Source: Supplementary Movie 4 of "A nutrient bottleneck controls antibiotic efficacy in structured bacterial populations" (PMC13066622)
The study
The authors immobilise stationary-phase E. coli in transparent granular hydrogel and use confocal microscopy to follow the population as nutrient and antibiotic diffuse in from one side.

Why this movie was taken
It is one of a series varying glucose, antibiotic and cell concentration. Here cells start at 10^8 CFU/mL, and the cell-free reservoir contains 2048 µg/mL fosfomycin (about 250 times the minimum inhibitory concentration) and 2.2 mM glucose, ten times the glucose of the base condition. Removing a divider at time 0 joins the two gels. Green is GFP made by the cells, reporting live cells with intact membranes; magenta is propidium iodide, a dead-cell indicator. Three biological replicates are stacked as horizontal strips; the dark region at the left of each is the reservoir side. Each image is stitched from several fields, so faint grid lines may be stitching artefacts. Held at 37 °C. The printed clock runs from 0.5 to 24.5 h, about 0.5 h per frame. Scale bar 1 mm.

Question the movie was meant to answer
What happens to the live-cell and dead-cell signals over time and with distance from the reservoir at this glucose level, and do the replicates agree?

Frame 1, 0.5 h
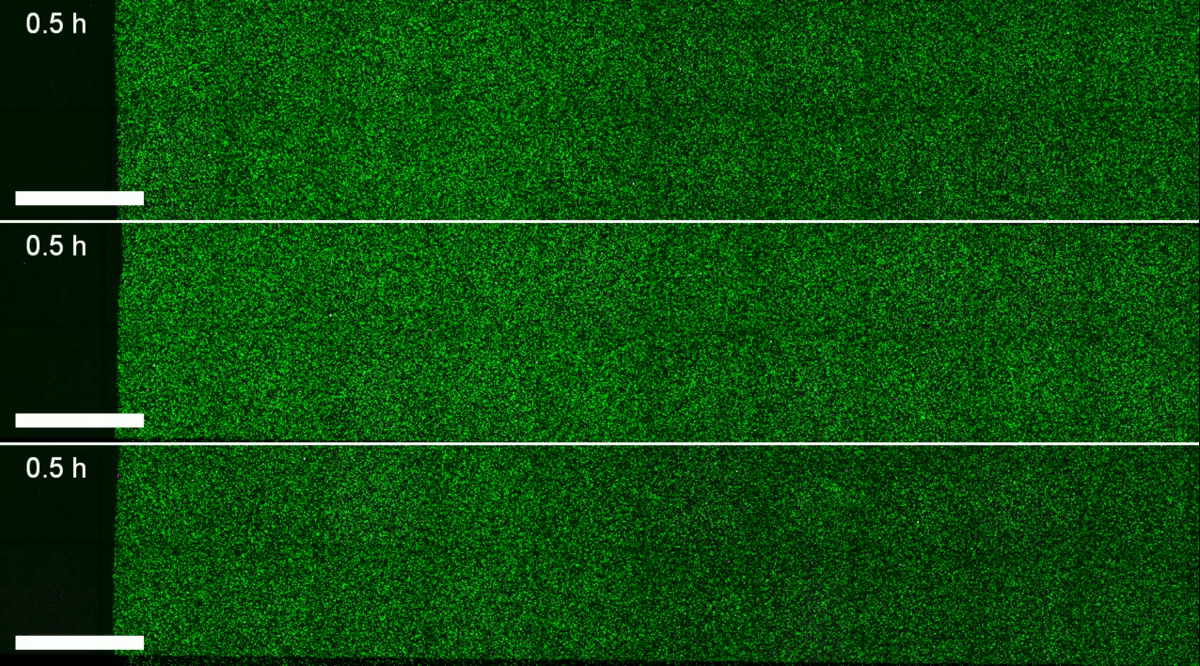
The system is a starved population of stationary-phase E. coli, held in place in a granular hydrogel so that each cell experiences whatever chemistry reaches its position. Their GFP stays inside while the envelope is intact, whereas propidium iodide binds DNA only once membranes fail. Fosfomycin, known to enter through the sugar-phosphate transporters GlpT and UhpT, blocks MurA, the first committed step of peptidoglycan synthesis (PMC5352689). It therefore usually kills cells that are building wall, which rupture under turgor, while dormant cells with little wall synthesis tend to survive. Glucose can wake these cells, but the cells also consume it, so those nearest the reservoir may shield those deeper in. The experiment asks how far tenfold more glucose carries susceptibility, and killing, into the population.

At 0.5 h the cells are still almost all intact: GFP-bearing cells fill the gel right up to the reservoir boundary, with only scattered propidium iodide-positive specks and no dead zone. In all three replicates, cells within about 4 mm of the reservoir already shine 10-20% brighter in GFP than those deeper. In the series' glucose-free movie GFP is even with depth from the start, so this is probably an early response to the first traces of glucose, such as renewed protein synthesis or a recovering cytoplasm. The third replicate is slightly dimmer overall, which need not reflect biology.

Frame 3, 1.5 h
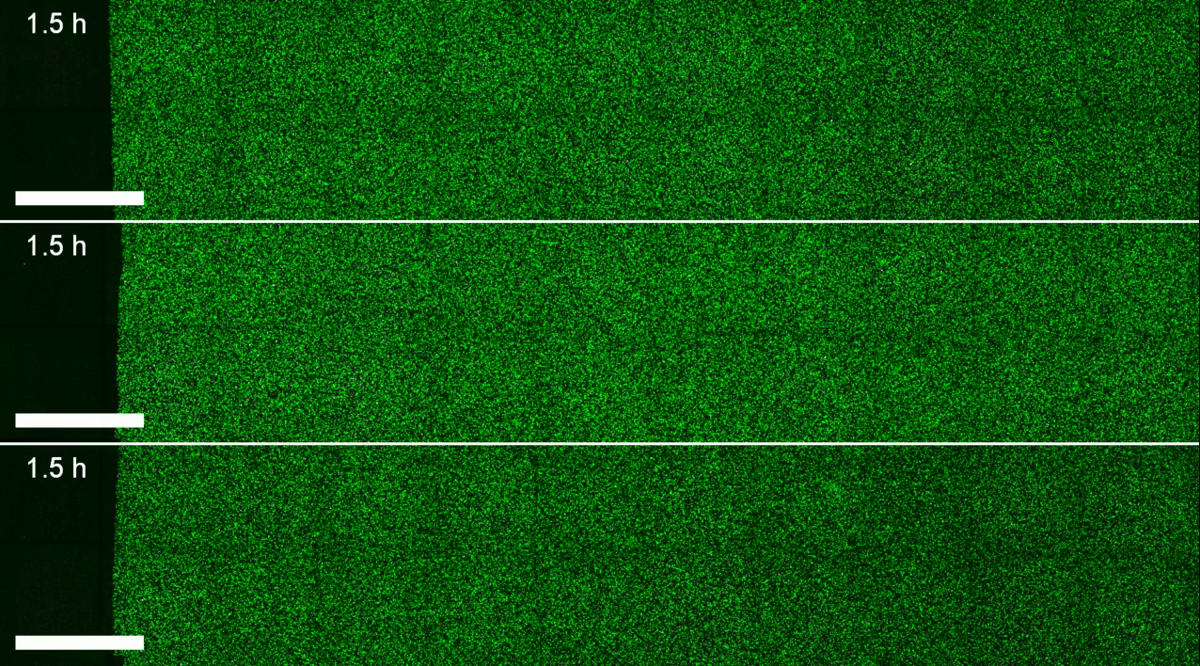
The population is still in a lag before killing, but glucose is probably already changing cells deep in the gel. The brighter GFP zone spreads inward, from about 4 mm at 0.5 h to a little over 5 mm at 1.0 h and nearly 6 mm at 1.5 h in the first two replicates, less clearly in the third. Cells at 4-5 mm gain about 15-25%. In the glucose-free companion movie GFP changes by the same small amount at all depths, so this moving edge probably reports starved cells responding to glucose, through new synthesis, a rise in cytoplasmic pH or both.

Cells nevertheless remain intact throughout the gel, with only isolated propidium iodide-positive specks and no dead zone in any replicate. Cells near the reservoir likely face drug far above the inhibitory concentration, yet their envelopes hold. MurA inhibition does not break existing wall; cells must probably first exit stationary phase, use up remaining precursors and begin remodelling peptidoglycan before turgor ruptures them. Slow propidium iodide entry could also delay the dead-cell signal.

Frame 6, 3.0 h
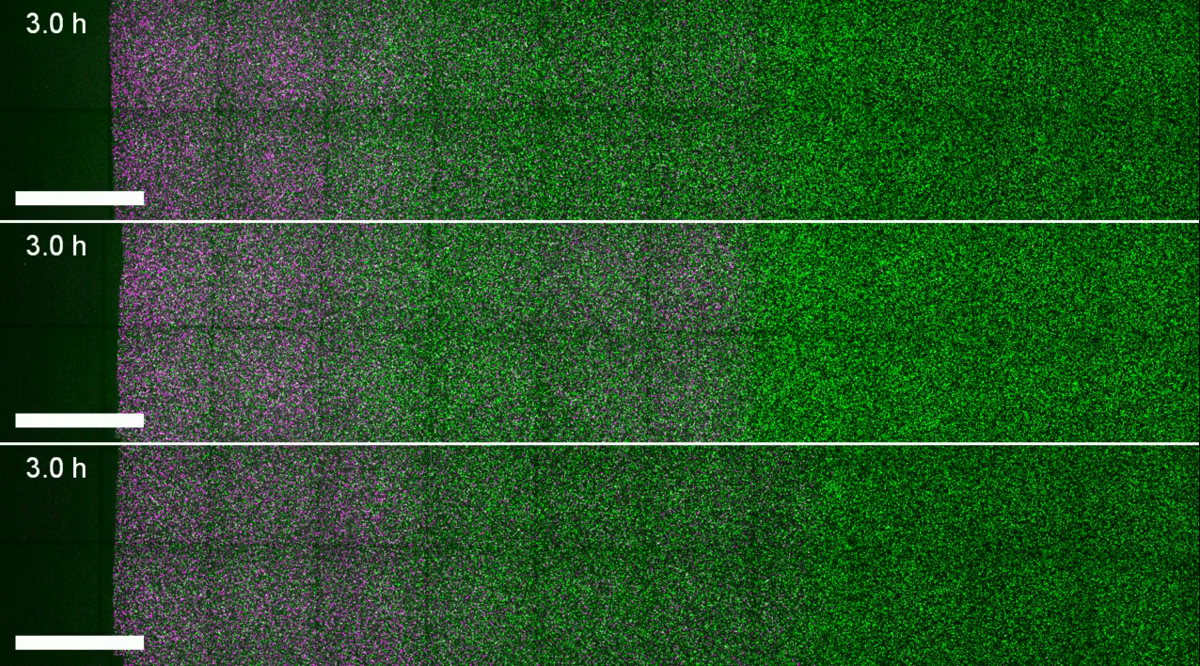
The lag ends and cells die in large numbers, first beside the reservoir and then over about 5 mm within little more than an hour. Between 1.5 and 2.0 h, cells in the outermost 1.5-2 mm begin taking up propidium iodide, and by 3.0 h stained cells reach 5.1-5.5 mm in all three replicates. Staining thins with depth in the first and third; in the second, mid-depth is sparser than the leading edge. The sharpest steps lie near stitched-field borders, so the front's exact shape is uncertain.

Many cells carry both GFP and propidium iodide, suggesting membranes fail before GFP is fully lost. Those at the boundary are becoming propidium iodide-only, and a GFP haze appears in the reservoir, strongest next to the dying cells. It is absent from the glucose-free movie, where cells do not die, so it is probably protein escaping from lysed cells.

The depth killed so quickly matches the zone whose GFP had brightened by 1.0-1.5 h, so these cells probably woke nearly together and failed after a similar delay of about two hours. Just beyond the front, cells brighten by about 20% in GFP in all three replicates.

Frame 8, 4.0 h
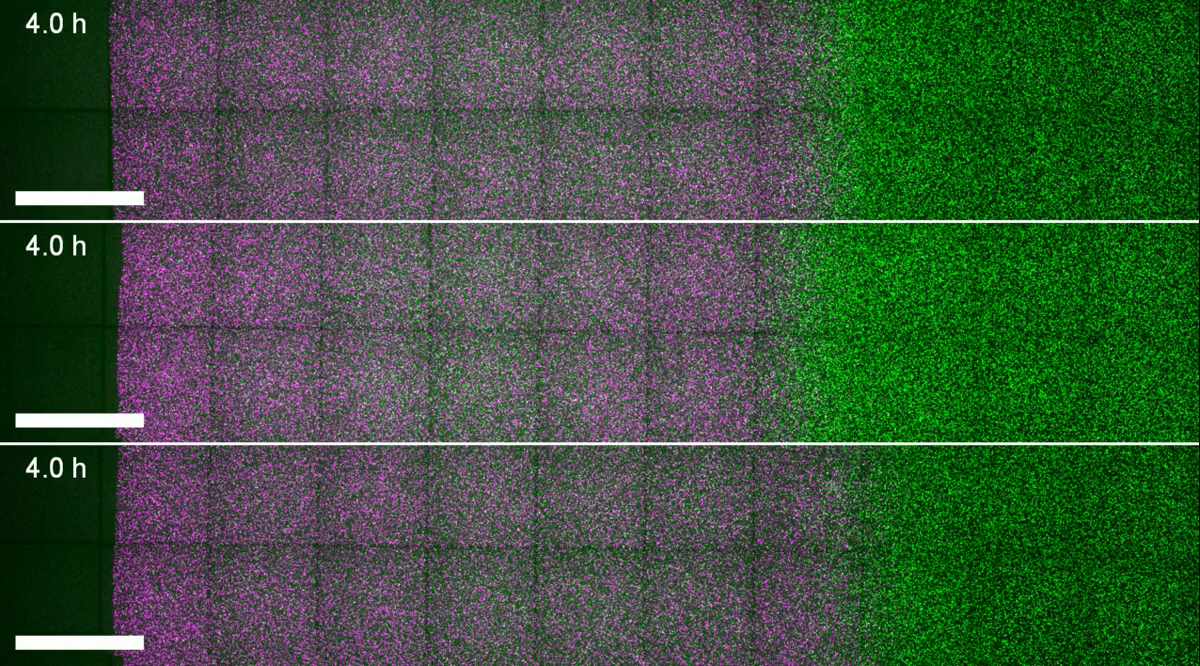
The killing front slows and sharpens as cells behind it keep losing membrane integrity. By 3.5 h about half of the cells out to 5 mm or more have been stained, and by 4.0 h propidium iodide fills most of that zone. Its leading edge advances only 0.6-0.7 mm in the hour, putting the middle of the transition at about 5.3-5.9 mm, shallowest in the second replicate and deepest in the third. Because this edge now moves past stitched-field borders, it is a real biological boundary.

Cells in the middle of the killed zone retain more GFP than those nearer the reservoir, so loss of GFP probably lags behind propidium iodide entry.

Just beyond the front, cells stay largely propidium iodide-free and are now about 40% brighter in GFP than at the start in all three replicates. They are probably waking on glucose but have not yet failed. The fast sweep thus gives way to a slower travelling front. That change could reflect shallower, later glucose supply or consumption of glucose by the awakened cells; the frames cannot separate these.

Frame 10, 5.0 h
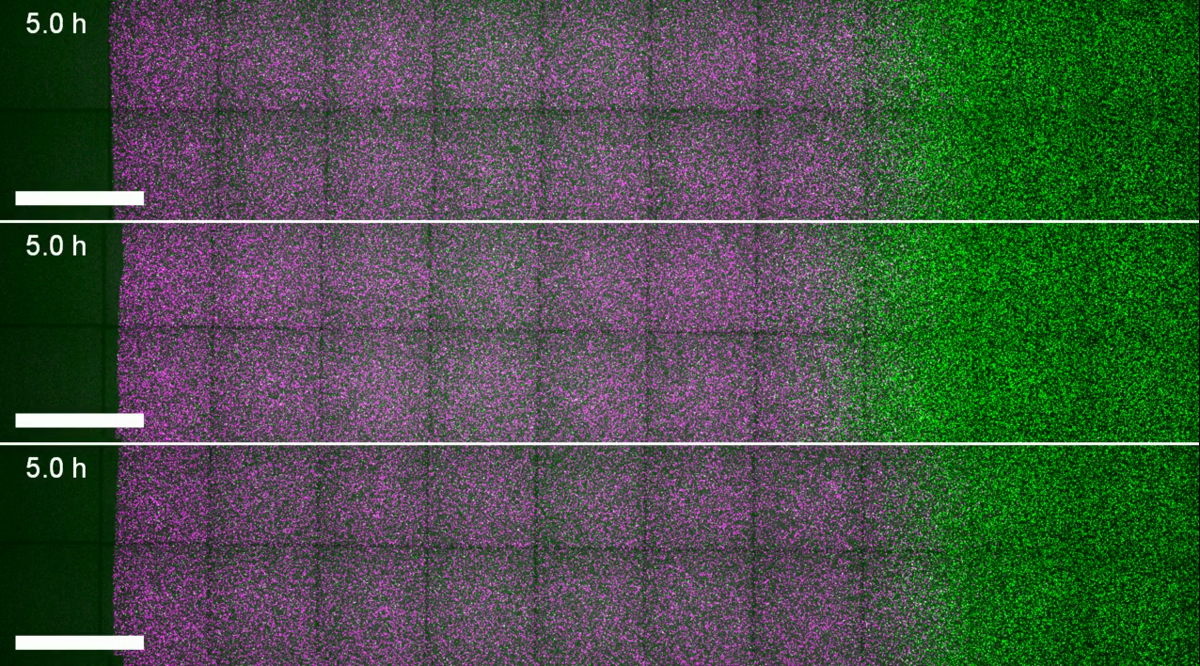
Cells farther in are now losing membrane integrity: the killing front advances about 0.6 mm between 4.0 and 5.0 h in every replicate, reaching roughly 6-6.5 mm, still slightly deepest in the third. This is the same pace as in the previous half hour, so the travelling front is steady. It stays graded over 0.8-0.9 mm, with intact cells, propidium iodide-positive cells and cells carrying both signals intermixed. Neighbours at the same depth probably leave dormancy and fail at somewhat different times.

Behind the front, mid-zone cells, especially in the second replicate, become more dominated by propidium iodide as their GFP fades, supporting GFP loss after permeabilisation. Just ahead, intact cells remain brighter in GFP than those deeper, and this brighter band has shifted inward with the front. That fits glucose waking cells shortly before fosfomycin kills them. At 6.4 mm, cells began to brighten near 2 h and start to fail only between 4.2 and 4.9 h, a longer delay than the two hours seen at 5 mm, perhaps because less glucose reaches them.

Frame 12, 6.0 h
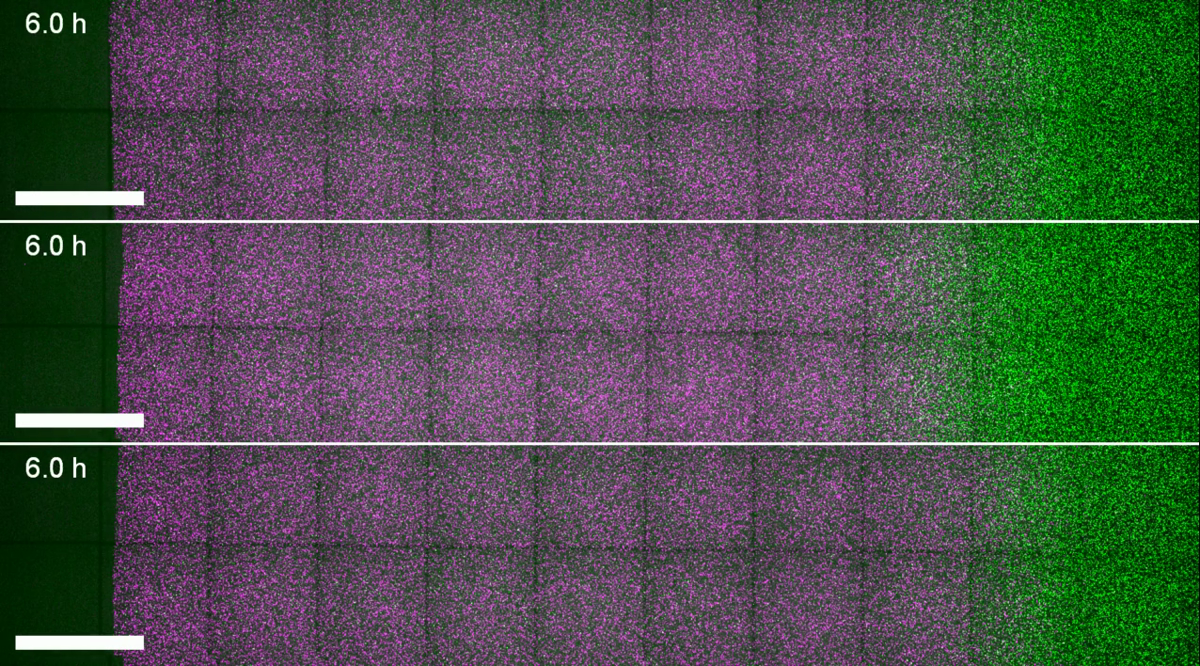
The killing front keeps moving inward. Cells about 0.7-0.8 mm deeper lose membrane integrity between 5.0 and 6.0 h, bringing the edge to roughly 7 mm in the first and third replicates and slightly less in the second. The transition keeps its width of about 0.9 mm, with intact, double-positive and propidium iodide-only cells mixed through it in all three replicates. Cell-to-cell variation in lag, together with a shallow gradient of glucose or drug, would spread waking and lysis times like this, and the constant width suggests that the mix of fast and slow cells is similar at each depth.

Intact cells just ahead still carry brighter GFP than the deepest ones, and this band moves inward with the front, but the deepest cells have also brightened since the start, so glucose has probably reached them too. The steady pace gives no sign that glucose consumption is stalling the front, although a front slowed by consumption could also move steadily. Dead cells stop consuming, so killing may itself let glucose pass deeper. Behind the front, propidium iodide-positive cells dominate, with no visible recovery of GFP-bright cells.

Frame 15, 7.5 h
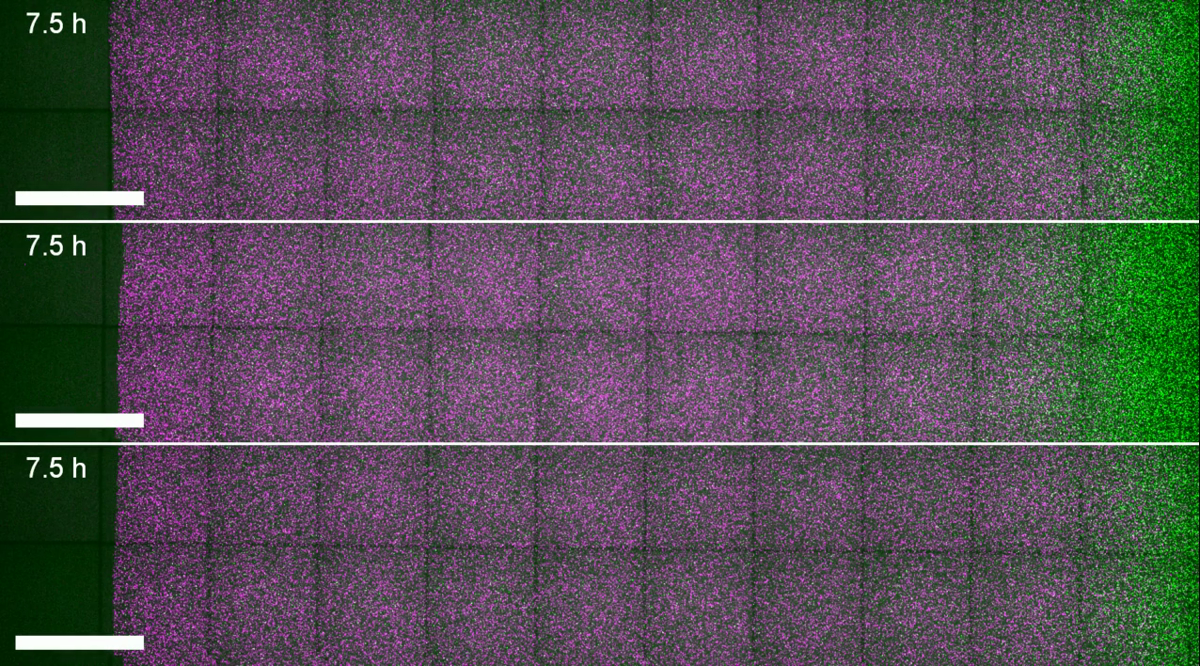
Cells near the far end of the imaged gel are now losing membrane integrity. The killing front moves in by another 1.0-1.1 mm between 6.0 and 7.5 h, reaching 7.7-8.2 mm in all three replicates, still shallowest in the second and deepest in the third. Only about 0.3-0.8 mm of mostly intact cells remains in view, so later survival there says nothing about cells beyond it.

The front averages about 0.7 mm/h, the same as in the previous two hours within measurement. No depth in view has stayed protected, so at this glucose level and cell density supply probably outpaces demand, although glucose is not imaged and its consumption may still set part of the pace.

In all three replicates the remaining cells brighten in GFP right to the far edge, to about 1.4-1.6 times their starting signal, so glucose has probably reached and woken them before fosfomycin kills. The second looks brightest because it started brighter; the third gains the most. Behind the front, double-positive cells give way to propidium iodide-dominated ones, and no GFP-bright population recovers.

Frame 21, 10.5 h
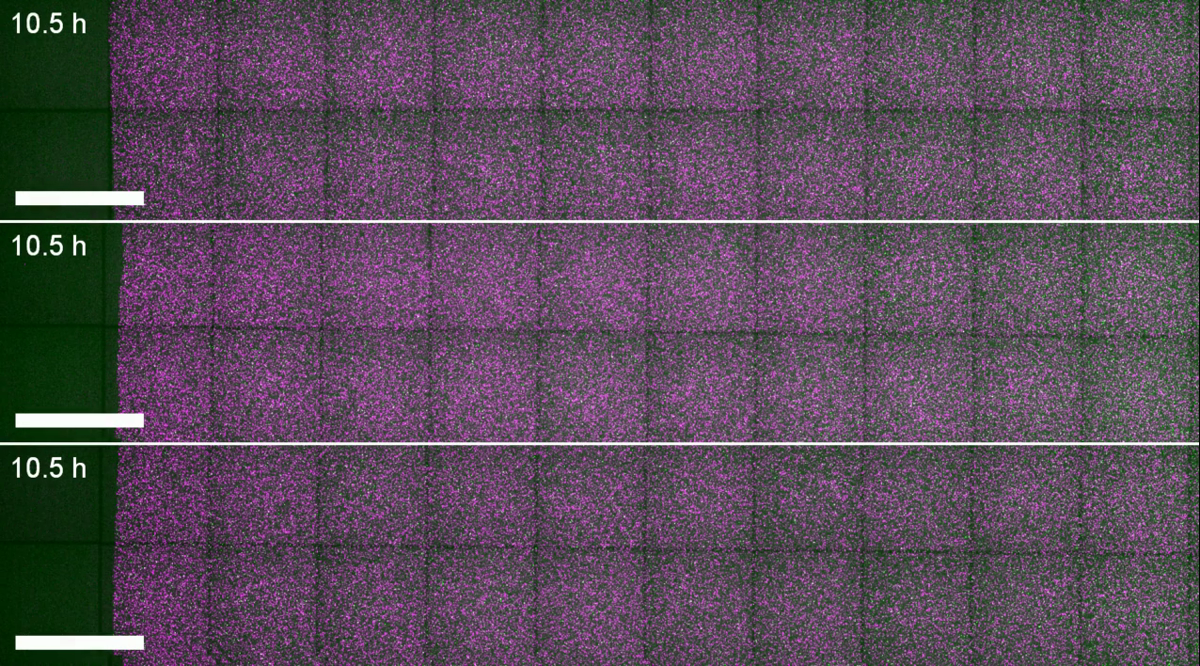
The last intact cells in view lose membrane integrity, so killing now spans the whole 8.5 mm imaged depth. The remaining GFP-bright band collapses by about 8.5 h in the third replicate, about 9.0 h in the first and 9.5-10 h in the second. This order matches their earlier front depths, so the replicates differ by only about an hour. The front keeps roughly its earlier pace to the edge, so no cells in view are sheltered by those upstream.

From about 10 h, little changes. GFP remains higher with depth, but most of that difference lies in the diffuse signal between the cells: the speck-to-background contrast of individual cells has fallen to about half its starting value at every depth. Lysed cells have therefore probably released GFP into the gel, and near the reservoir it drains outward, where the haze has kept rising. GFP-bearing specks also persist among propidium iodide-positive cells; these could be scattered dormant survivors or dead cells with residual GFP, and the resolution cannot tell. No patch regains bright GFP, so there is no visible regrowth so far.

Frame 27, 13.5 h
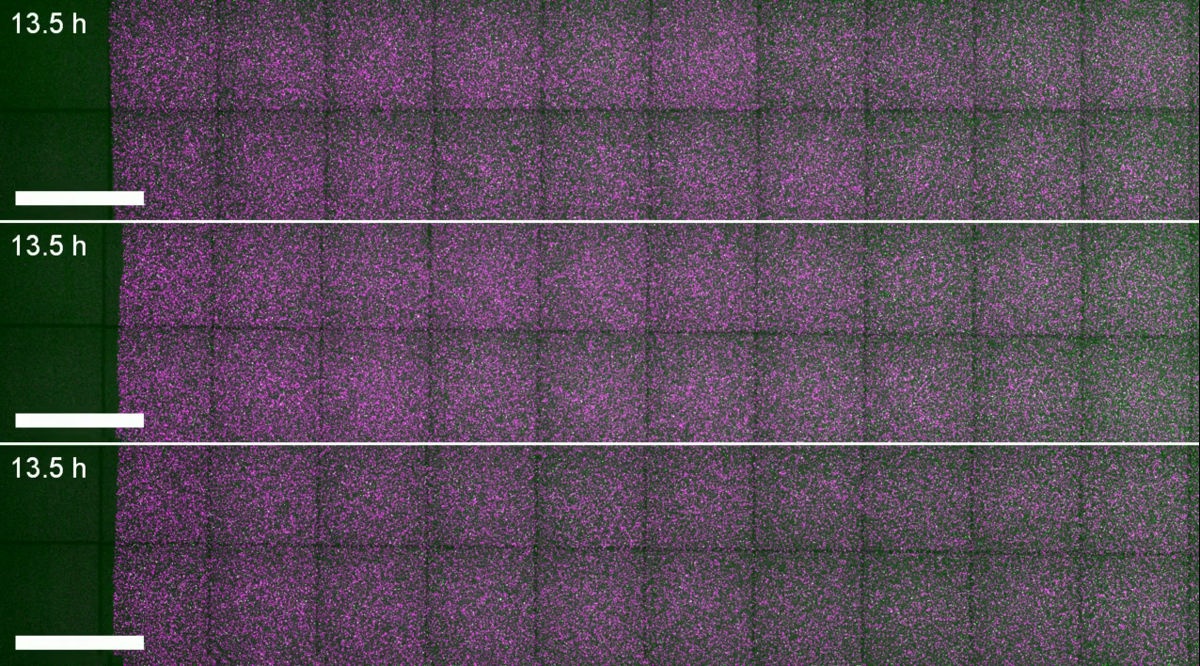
The population has reached a plateau: between 10.5 and 13.5 h, propidium iodide-positive cells dominate the whole imaged depth in all three replicates. Stained cells stay where they died, so the gel preserves a stable map of the killing, and total staining falls by no more than about 5%.

GFP still rises with depth, and slightly more steeply than before: the diffuse signal between cells drops a little near the reservoir and increases at the far end. Individual cells keep similar, low GFP contrast everywhere. Protein released by lysis is thus probably draining into the reservoir from one side, while GFP may still be arriving from cells dying beyond the imaged field on the other; surviving cells are not needed to explain the gradient.

No GFP-bright microcolonies appear, even near the reservoir, where killing began more than 10 h ago. Any dormant survivors are therefore not visibly regrowing while drug and probably some glucose remain. Fosfomycin-resistant mutants with impaired GlpT or UhpT uptake arise readily in other studies (PMC13188857), but this optical section may sample too few cells to exclude rare ones.

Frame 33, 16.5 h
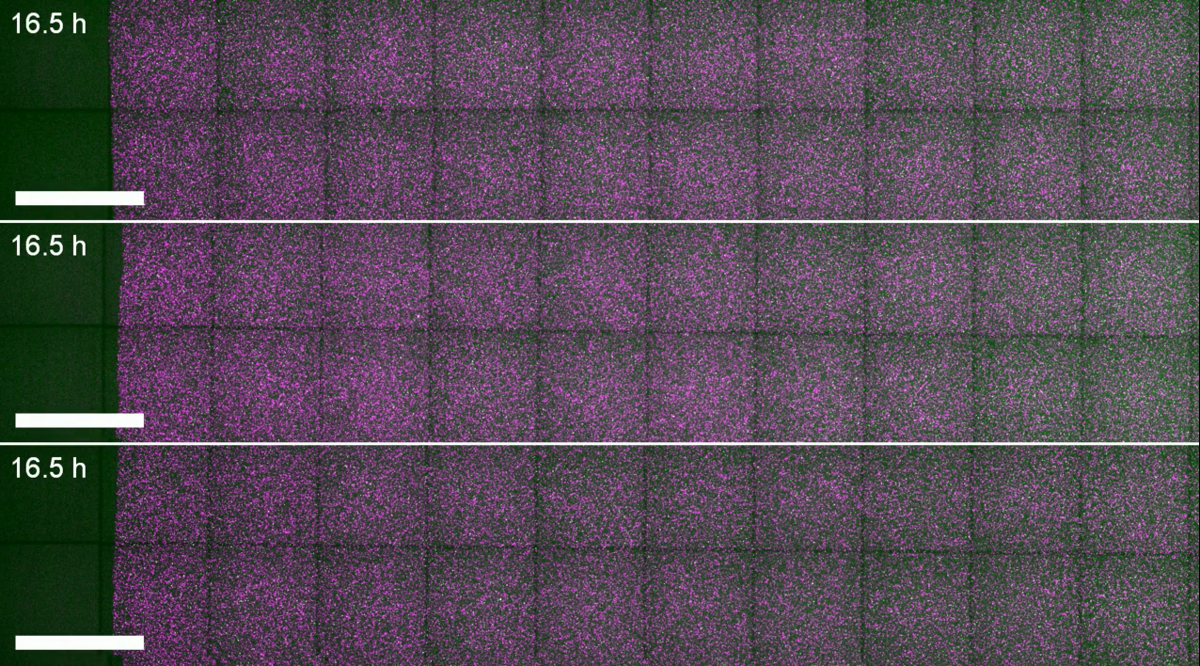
The population stays in its killed state: between 13.5 and 16.5 h, propidium iodide-positive cells dominate the whole imaged depth in all three replicates. Staining fades by only 2-4%, at all depths alike, so there is no new wave of death or recovery. Most dead cells' DNA evidently still holds dye, which suggests that their remains are neither dispersing nor degrading quickly in the gel.

The diffuse GFP between cells still rises with distance from the reservoir and holds its shape, as expected if protein released from lysed cells spreads only slowly through the gel and drains into the reservoir. Scattered dormant survivors remain possible.

No GFP-bright microcolonies expand. In companion movies with the same glucose but only 64 or 16 µg/mL fosfomycin, bright microcolonies are already visible by about 16 h inside the killed zone, so survivors there can regrow after the main population dies. Their absence here therefore points to the higher drug dose rather than starvation, whether it has killed those survivors or still blocks them. Rare or slow-growing survivors could still go unseen.

